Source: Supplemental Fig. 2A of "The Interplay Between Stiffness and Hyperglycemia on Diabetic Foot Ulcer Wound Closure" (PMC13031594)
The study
The authors culture adult human dermal fibroblasts (HDFa) on fibronectin-coated PDMS around a 1 mm round mask, remove the mask to leave a circular cell-free gap (the model wound), and film the cells on PDMS of normal (57 kPa) or diabetic (90 kPa) plantar skin stiffness, in normal (5.5 mM) or diabetic (11.1 mM) glucose.

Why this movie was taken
It is one of four TrackMate videos (2A–D), one per condition. By the order used throughout the paper, 2A is probably normal stiffness with normal glucose, but the caption does not say so. Grey/white signal is nuclei stained live with SPY595-DNA (TexasRed channel, 10x objective). Rings mark detected nuclei and lines are their tracks, coloured by mean track speed; the colour scale is not shown in the frames. Black corners lie outside the circular analysed area. One frame per 10 min, 0 to 48 h, clock printed. The scale bar is unlabelled; the matching figure gives 500 µm.

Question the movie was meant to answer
How do individual cells move after the gap is opened, in what directions and at what speeds, and does this vary with position or time?

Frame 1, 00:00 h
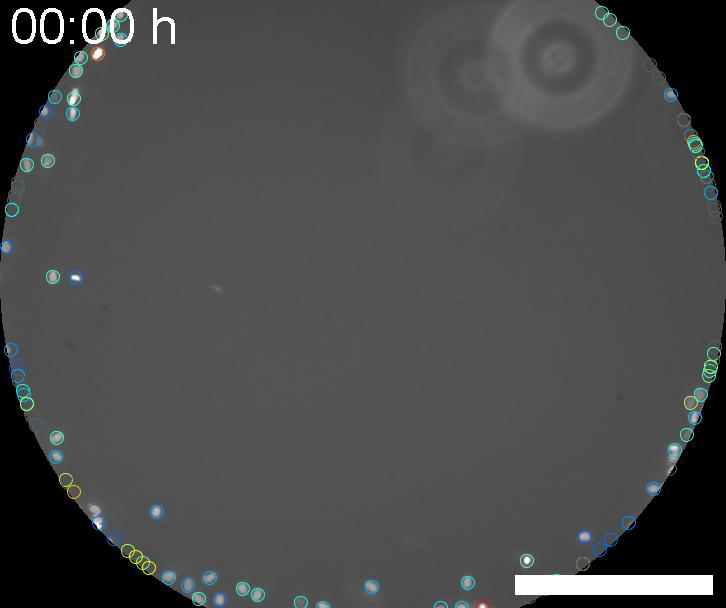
Adult dermal fibroblasts are facing a newly opened gap, the culture version of a dermal wound that they must repopulate by crawling and, possibly, dividing. Fibroblasts generally migrate as loosely connected individuals: integrins grip fibronectin, actin polymerisation pushes the front forward, and myosin contraction pulls the nucleus and rear along. Contact with neighbours discourages protrusion toward them, so a free edge usually biases movement into open space. Substrate stiffness can alter adhesion and traction, while glucose can affect metabolism and oxidative stress. This condition is probably normal for both, and the tracks should show whether migration is directed, how fast it is, and whether it varies with position or time.

The gap is still essentially empty. SPY595-DNA marks nuclei in an uneven rim, with only a few slightly inside it and almost none in the centre. Most are smooth and oval, as in interphase; a few small, very bright ones may be condensed nuclei of mitotic or dying cells. Cell bodies and protrusions are unlabelled, so the true front may lie ahead of the nuclei. No migration is visible yet: ring colours report mean speed over each whole track, and many rings along the analysis boundary enclose no clear nucleus, so they may be false detections.

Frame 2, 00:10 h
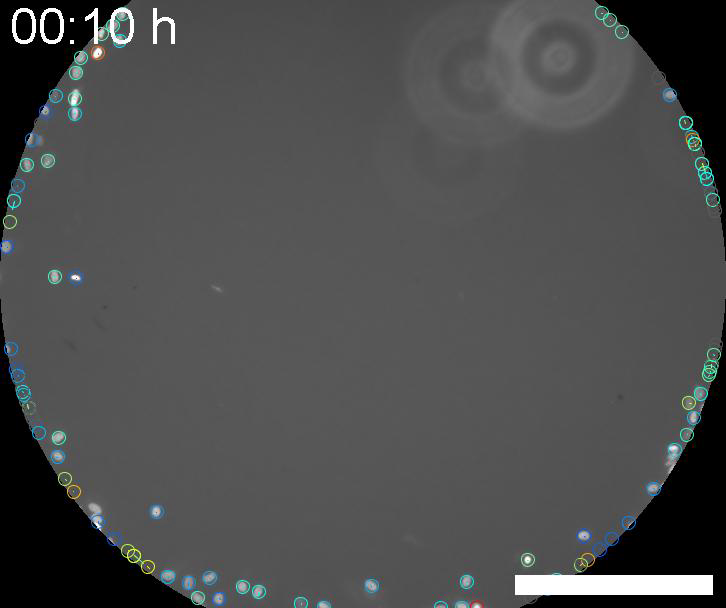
The rim fibroblasts may already be starting to edge into the gap, but the steps are tiny. Several nuclei shift a few micrometres inward: the interphase-like one beside the very bright nucleus on the left moves about 5 µm toward the centre, and some at the lower and right margins make similar or smaller shifts. Because nuclei on opposite sides move in opposite directions while the bright nucleus and the isolated cell inside the lower-left rim barely move, stage drift is unlikely. Localisation error could still account for the smallest steps, so one interval cannot establish speed or persistence.

If real, this is probably actomyosin pulling nuclei toward protrusions already extended onto the open fibronectin, though neither is labelled. The bright, compact nucleus keeps its shape and place, which does not yet separate mitosis from death. Boundary rings without nuclei appear, vanish or jump along the edge, strengthening the case that they are false detections.

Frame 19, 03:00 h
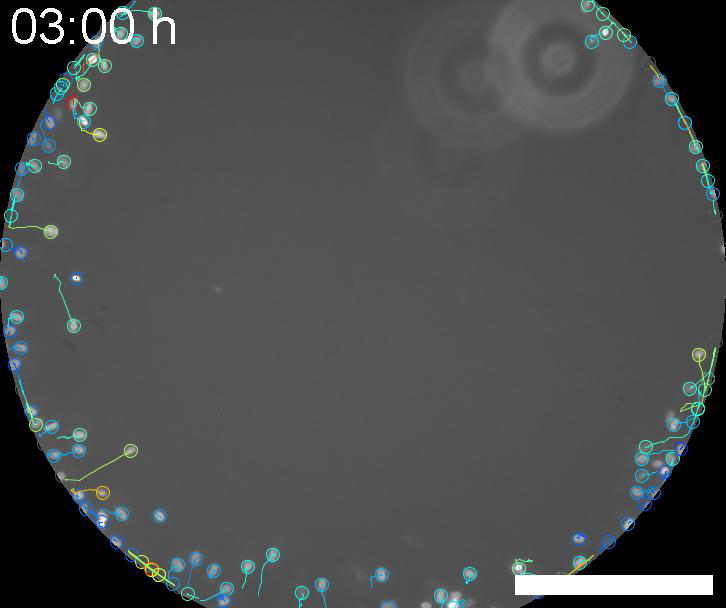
The fibroblasts have begun to invade the gap, mostly as individuals rather than as a sheet. Inward tracks from opposite sides now exceed localisation error, which confirms the tentative early movement, although the centre stays empty. Timing and direction differ between cells. A lower-left leader, now well ahead of its neighbours, travels inward at about 90 µm/h during the last hour. A cell at the bottom advances early, then slows. The interphase-like cell beside the bright nucleus lingers for over an hour, then covers roughly 130 µm mainly along the rim. The isolated lower-left cell scarcely moves. Free space therefore biases movement but does not dictate it; differences in polarity and adhesion probably contribute.

New nuclei cross the analysis boundary, so recruitment from outside explains much of the gain; no division is clear. At least one boundary ring I suspected was false joins an entering nucleus, but straight tracks along the boundary remain suspect, and such jumps could inflate mean speed. The bright left nucleus, compact and stationary for three hours, is more likely dying or dead than mitotic.

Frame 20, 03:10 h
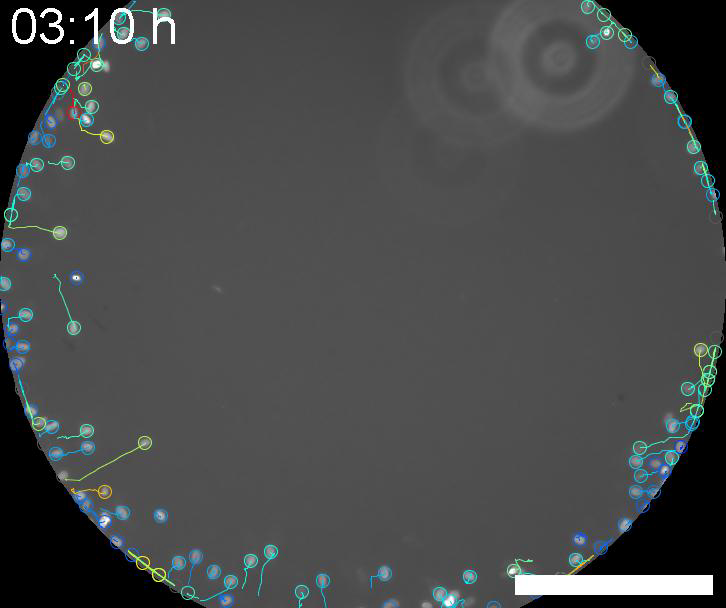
The fibroblasts keep invading as individuals, in uneven spurts. By the 500 µm bar, the lower-left leader's nucleus jumps about 40 µm toward the centre along its existing line, far above its recent average, while two cells behind it and several on the left and upper-left rim advance roughly 15 to 25 µm. Some lower-right cells move about 15 µm the opposite way, toward the gap, and the bright compact nucleus and isolated lower-left cell barely shift, so stage drift is not the cause. The cell that had run along the rim has nearly paused.

Stop-and-go steps like these probably reflect protrusions pulling forward until rear adhesions release and the nucleus lurches ahead; neither adhesions nor actin is labelled. Two crowded upper-left nuclei look brighter and closer, but both were already present, so this is not evidence of division.

One correction: that bar makes the field about 1.8 mm wide against a 1 mm mask, so my absolute speeds, including 90 µm/h, may be too high.

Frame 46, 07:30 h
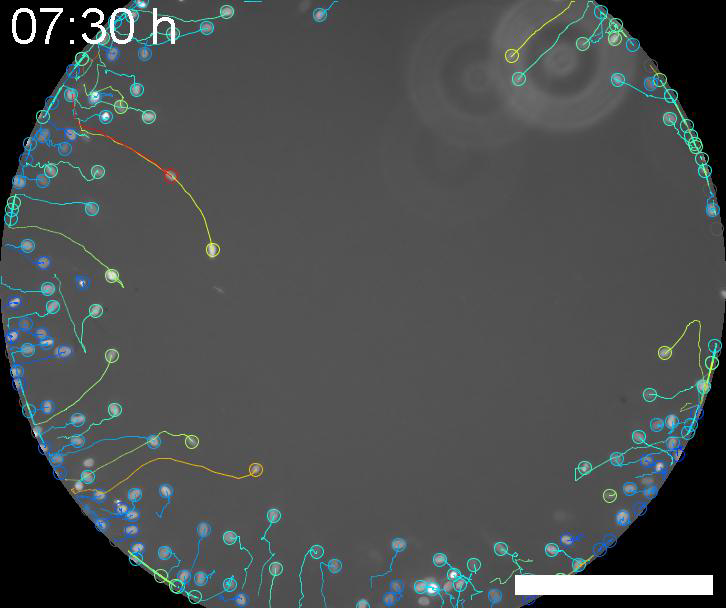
The fibroblasts now invade with strong individual differences: a few scouts migrate persistently while most cells near the rim advance slowly, so the centre is still empty. The upper-left scout travels about 400 µm along a smooth curve, roughly 95 µm/h by the bar and perhaps overestimated. A second cell pauses around 05:00, then follows almost exactly the same path. It may be using the scout's tail or the matrix it left behind, but a feature of the substrate could also guide both.

Leading is not a fixed role. The lower-left leader slows sharply, and a cell from behind overtakes it at close to the upper-left scout's pace. The cell beside the bright nucleus reverses after about 05:20, while a right-rim cell runs along the edge before turning inward. Such turns probably reflect a new protrusion winning and re-polarising the cell.

Two cells enter from the upper right on near-parallel tracks, so recruitment continues; no division is clear. The bright nucleus has not divided after 7.5 h: it has shrunk, lost about half its signal since 04:00 and wandered no more than about 30 µm. That favours condensed chromatin breaking up in a dead cell over a prolonged mitosis.

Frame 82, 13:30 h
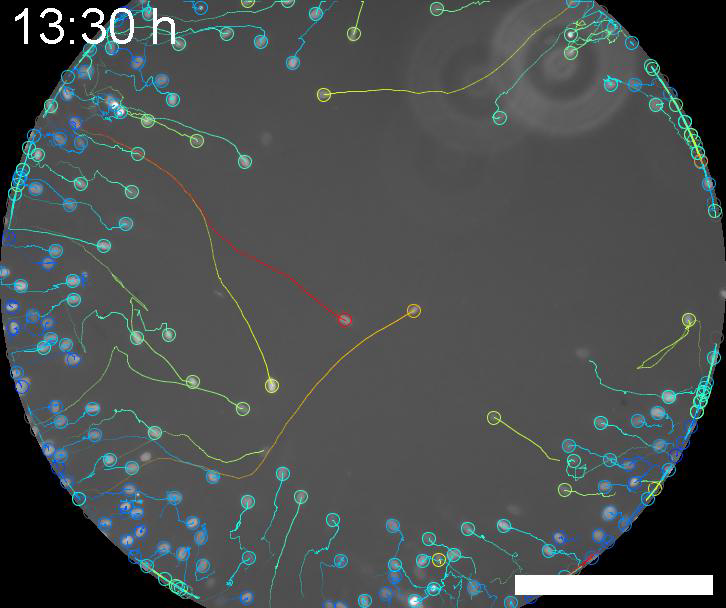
The fastest fibroblasts have now reached the middle of the gap, while most rim cells still advance slowly. The new lower-left leader, the cell that overtook its predecessor, turns sharply after 07:30 and then runs smoothly to the centre at about 95 µm/h by the bar. That persistence suggests stable front-rear polarity with few neighbours to disturb it.

The follower keeps to the scout's path until about 09:30, when their nuclei are roughly 120 µm apart, then veers off and outpaces it. Its front may have touched the scout's tail and been repelled (contact inhibition of locomotion), but cell bodies are unlabelled. The split weakens the idea of a shared substrate guide, at least beyond that point. The upper-right pair also diverges, and one right-rim cell turns back outward.

The first convincing division appears on the left: a cell that had slipped back and brightened has one bright nucleus at 08:30 and two compact, adjacent nuclei by 09:30, which then separate. Proliferation therefore contributes, though migration and recruitment still dominate. Nearby, the long-condensed nucleus fades to a faint remnant, confirming that it was dying. Some dim nuclei lose their rings, so a lost track does not mean a lost cell.

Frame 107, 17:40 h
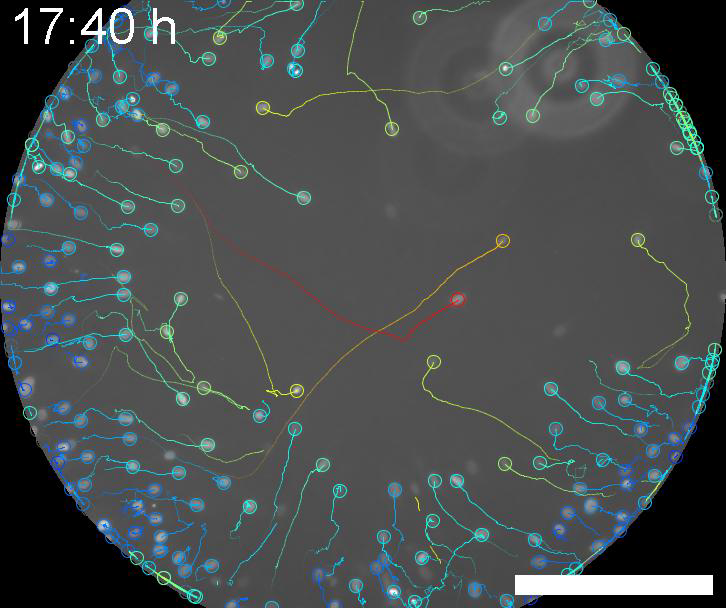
The fibroblasts now seed the gap by division as well as migration: the upper-left scout divides far ahead of the main front. It nearly stops after 13:30, drifts back slightly, and by 16:20 is two compact, bright nuclei, which lie about 110 µm apart by 17:40. In other cells, mitotic entry dismantles most focal adhesions and rounds the cell (PMC9106588), which probably explains the stall, although adhesions are unlabelled here.

The other two leaders keep going, each at roughly 70 µm/h. The former follower crosses the lower-left leader's trail, then turns sharply to run almost parallel to it, perhaps following matrix or contacts, or by chance.

Closer to the rim, encounters appear to redirect cells. One left-side cell comes within about 80 µm of the stalled scout and reverses, while a cell entering from the top veers away from another. Both fit contact inhibition, but cell edges are unseen. Front-row cells on the left advance at about 10 to 30 µm/h, while the typical tracked nucleus nets nearer 10, so the front is filling in slowly behind its leaders.

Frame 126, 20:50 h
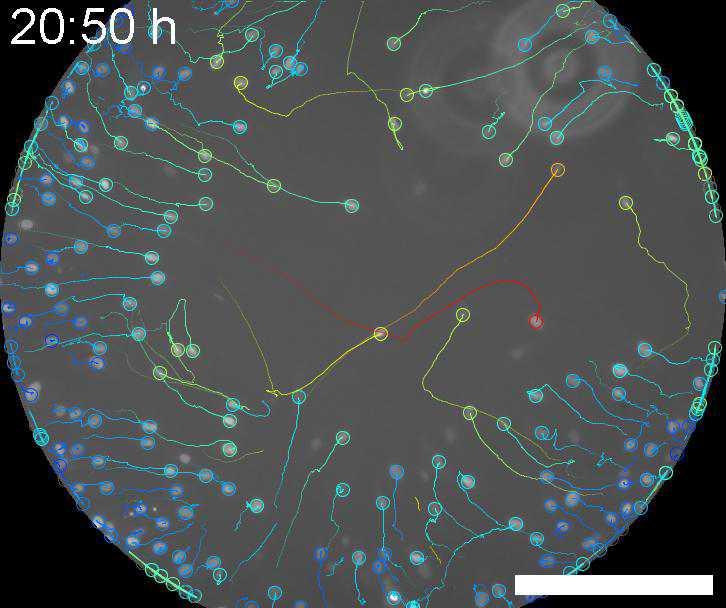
The fibroblasts increasingly reuse one another's paths. One scout daughter joins the lower-left leader's old trail and runs along it at about 120 µm/h until 19:20, then slows to about 35, while its sister heads back toward the rim. On the upper left, three cells advance in file, and a lower-right cell retraces an earlier leader's route. Repetition makes chance less likely and favours deposited matrix or aligned contacts as guides, although neither is labelled and a substrate feature remains possible.

Persistence is finite even in open space. The former follower covers about 140 µm in the first hour, then curves back and slows to roughly 40 µm/h. A dim, unringed nucleus lies about 90 µm away, so an encounter may be re-polarising it; preparation for division is another possibility. The lower-left leader holds about 70 µm/h.

Behind them, the left front advances at 20 to 30 µm/h. Near the top, a bright doublet separates, probably another division.

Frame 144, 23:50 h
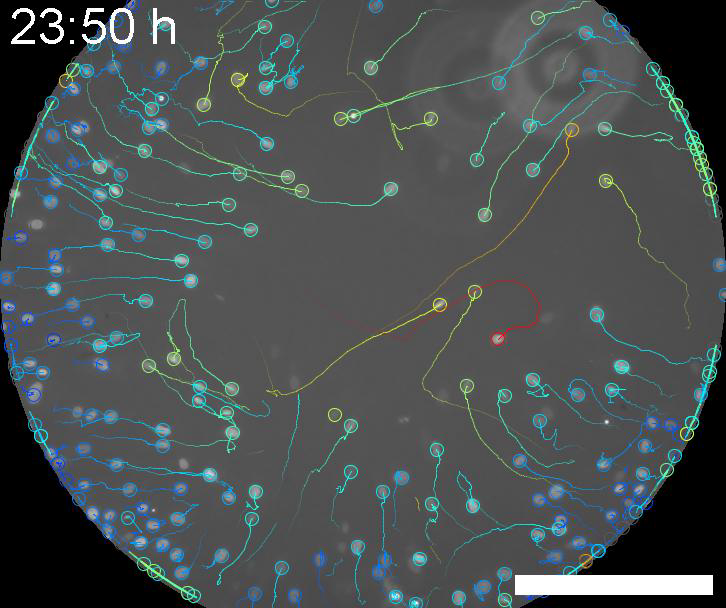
The fibroblasts are now filling in behind their leaders, which slow as the followers catch up. The former follower still curves back at a steady 35 µm/h or so without dividing, and the lower-left leader halves its pace to about the same. The scout daughter continues at about 55 µm/h, leaves the leader's trail and nears the former follower's, where the lower-right cell has almost stopped about 95 µm ahead. This again favours path guidance, but shared contacts could also explain it.

On the upper left, a follower moves at about 70 µm/h and closes from roughly 190 to 50 µm behind its slowing predecessor without turning, so close approach does not always repel. Another left-front cell overtakes its neighbour while most advance at 20 to 35 µm/h.

A nucleus on the lower left brightens at 21:50 and is a compact doublet by 22:20, probably a division. Near the top, a small bright body keeps pace with a dim nucleus, more like a carried remnant than a separating sister.

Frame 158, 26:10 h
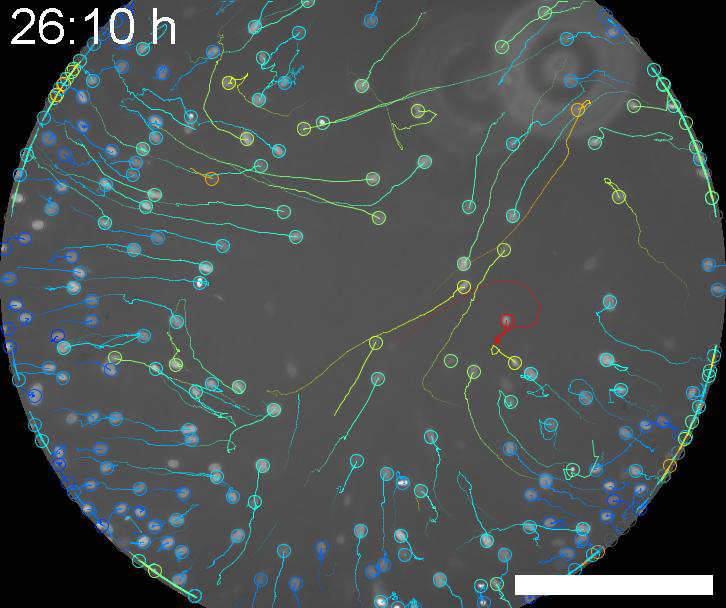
The fibroblasts are now joining across the middle of the gap and dividing there. The former follower brightens, is a doublet by 24:40, and its daughters lie about 110 µm apart by 26:10. Its earlier slowing therefore looks more like preparation for division than the encounter I favoured. A left-front leader stalls, backs up slightly and becomes a doublet by 26:10, the same pattern as the scout.

Encounters have different outcomes. The lower-left leader crosses almost to the upper-right side, pauses for about an hour near incoming cells, then turns back, as contact inhibition would predict. Yet the lower-right cell resumes at about 55 µm/h along that leader's trail and passes an oncoming cell with nuclei some 70 µm apart, neither reversing. Approach angle or shared guidance may decide which occurs, but cell edges are unlabelled.

Two upper-left followers speed up to about 90 µm/h and spread apart, while much of the left front advances at 20 to 60 µm/h.

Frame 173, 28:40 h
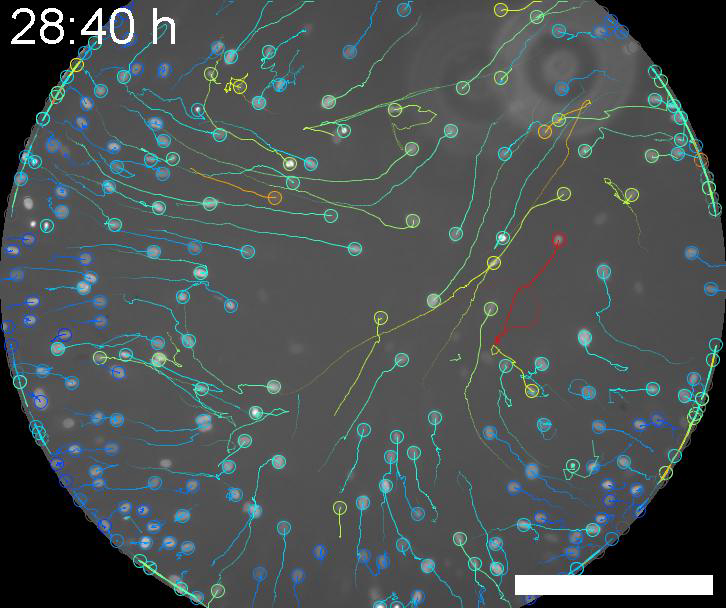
The fibroblasts now form two-way traffic across the middle of the gap. The lower-right cell continues toward the upper right at about 80 µm/h, while cells from that side come the other way at 30 to 50 µm/h along nearly parallel paths. Confluent fibroblasts align head to tail in either direction, and something similar may be starting here through contacts or shared matrix. The left-centre is still open.

The former follower's daughters head apart at different speeds: one slowly, at about 35 µm/h, the other in bursts, from roughly 125 to 55 to 140 µm/h. The divided left-front leader's daughters lie about 120 µm apart, and only one clearly continues inward.

More mitoses are probably starting. A lower-left cell backs up and stays bright and compact from 27:50, and two others brighten by 28:40. Near the far-left rim, one nucleus becomes a bright pair, probably a division behind the front.

Near the top, the small bright body and its dim nucleus retreat together, supporting a carried remnant.

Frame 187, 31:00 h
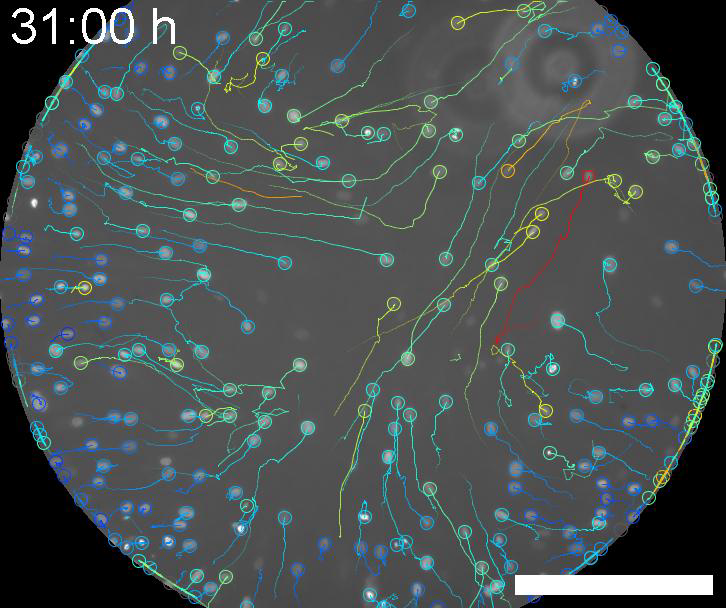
The fibroblasts now divide within the two-way streams across the centre, and the daughters mostly rejoin the traffic. The two cells that had brightened by 28:40 split by about 29:50. The central one's daughters separate along the stream axis, reaching about 180 µm apart. In other cells, adhesions and retraction fibres orient the spindle and guide respreading, which may explain this, though neither is labelled.

Head-on contact need not cause reversal. Around 29:50 two opposing nuclei nearly overlap, then continue past each other; the brighter one stays the outward-bound partner, so a tracker identity swap is unlikely. In contrast, the lower-right cell surges until about 29:30, then stalls some 60 µm from another nucleus.

A recruit from the bottom migrates inward at about 110 µm/h, while left-front leaders average about 40 µm/h, leaving the left-centre open. An upper-left follower stalls before brightening into an apparent doublet, repeating the earlier pre-division pattern. A right-side nucleus has also become compact and bright, probably entering mitosis.

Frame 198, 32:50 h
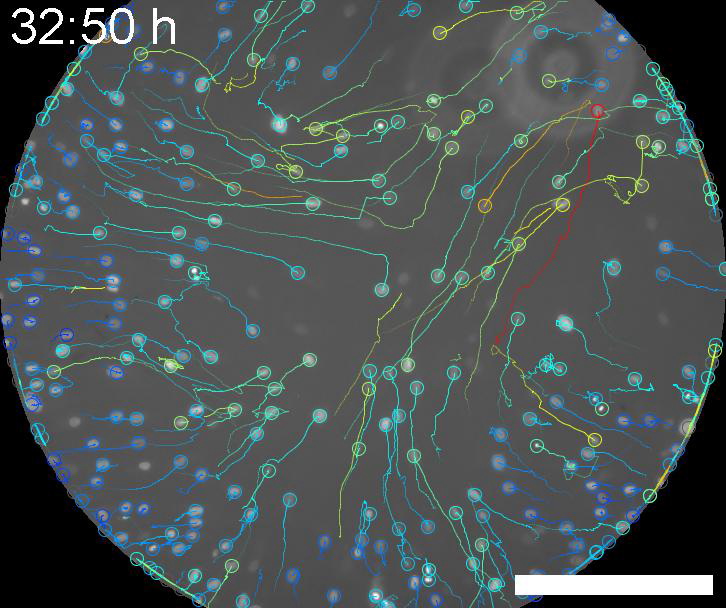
The fibroblasts now steer into existing traffic as well as into empty space. A leader from the upper left, crossing the open middle, bends by nearly 90° at the edge of the diagonal stream and runs beside it at about 40 µm/h. It passes an oncoming cell, which has lost its ring, with their nuclei roughly 65 µm apart. Turning alongside favours contact or matrix guidance over simple repulsion, though neither is labelled.

Behind it, a follower reuses an old path at about 100 µm/h, whereas left-front leaders slow to 10 to 25 µm/h and the left-centre stays open.

The doublet left by the stalled follower was a real division, and its daughters behave alike: both continue along the mother's line at about 40 µm/h and remain only about 55 µm apart. By contrast, the upper-left pair that split by 29:50 is now about 140 µm apart, one daughter running inward while the other barely moves. Daughters can therefore keep the mother's heading or part from it. A left-front cell backs up slightly, brightens and splits by 32:50, and a bright pair at the bottom is probably another division. Near the top, two nuclei converge until they overlap, so the bright spot there need not be mitosis.

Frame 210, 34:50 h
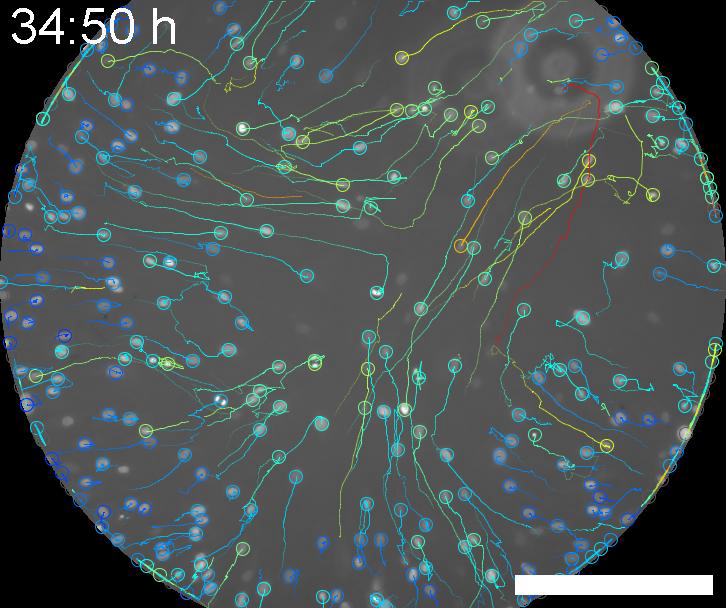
The fibroblasts at the edge of the remaining gap now stop to divide, so it shrinks little despite busy traffic around it. The leader that turned beside the diagonal stream stalls almost at once and is a bright doublet by 34:50. A left-front leader creeps inward, backs up and becomes a doublet too. Both repeat the earlier stall-before-division pattern, so the first leader's slowing probably reflects preparation for mitosis, although its turn still fits guidance. A lower-left cell is the exception, moving inward as it brightens before splitting.

In the stream, an outward-bound cell at about 55 µm/h passes an inbound one with nuclei some 30 µm apart, and neither reverses then. The inbound cell later backs up and divides by about 34:30.

Two upper-left cells still follow the divided leader's old trail, at about 40 and 65 µm/h, consistent with path guidance, while a neighbouring cell reverses as another approaches. The daughters of the cell that split by 32:50 are now about 210 µm apart: one heads inward, toward an older cell that is backing away from the gap, and the other runs rimward, slipping past a bright nucleus almost in contact.

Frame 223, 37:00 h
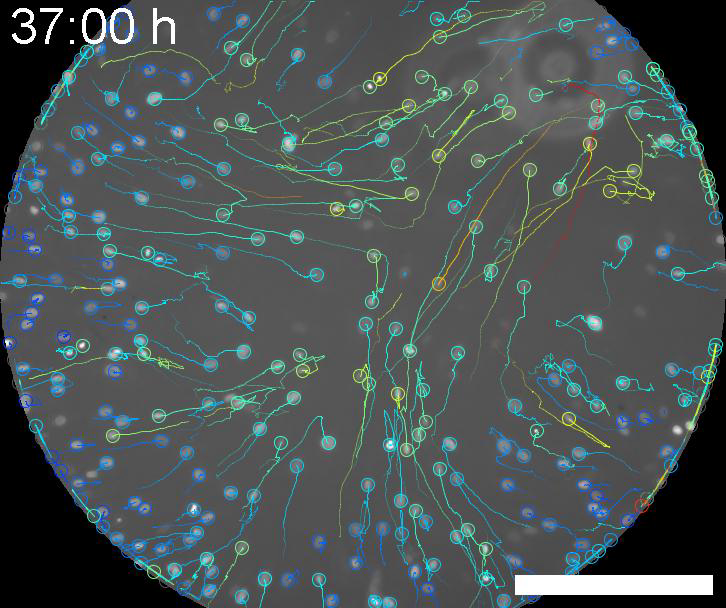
The fibroblasts are now adding cells by division faster than they advance into the remaining gap. The leader that turned beside the stream has daughters about 115 µm apart along its last path, one backtracking and the other almost stationary. The lower-left division sends one daughter back toward the rim at about 75 µm/h while its sister barely moves. Daughters therefore do not reliably inherit the mother's heading: separation along the division axis, probably reinforced by sister-sister repulsion, can initially outweigh the pull of free space. The left-front leader's daughters are only about 45 µm apart, both slightly further back.

Even at this sparse edge, meeting head-on does not force retreat. The inward-moving daughter meets the older cell backing out, their nuclei come within about 20 µm around 35:40, and the two swap places and continue.

More cells stop and split. A left-side cell, bright since 34:50, backs up and is a pair by 37:00; an upper cell halts and divides by 36:40; and one arriving from the upper right at about 60 µm/h stalls and becomes a doublet.

Two followers on the divided leader's trail advance at 35 to 45 µm/h, but the leading left-centre cell makes only about 12. Two-way traffic continues along the diagonal at roughly 50 µm/h.

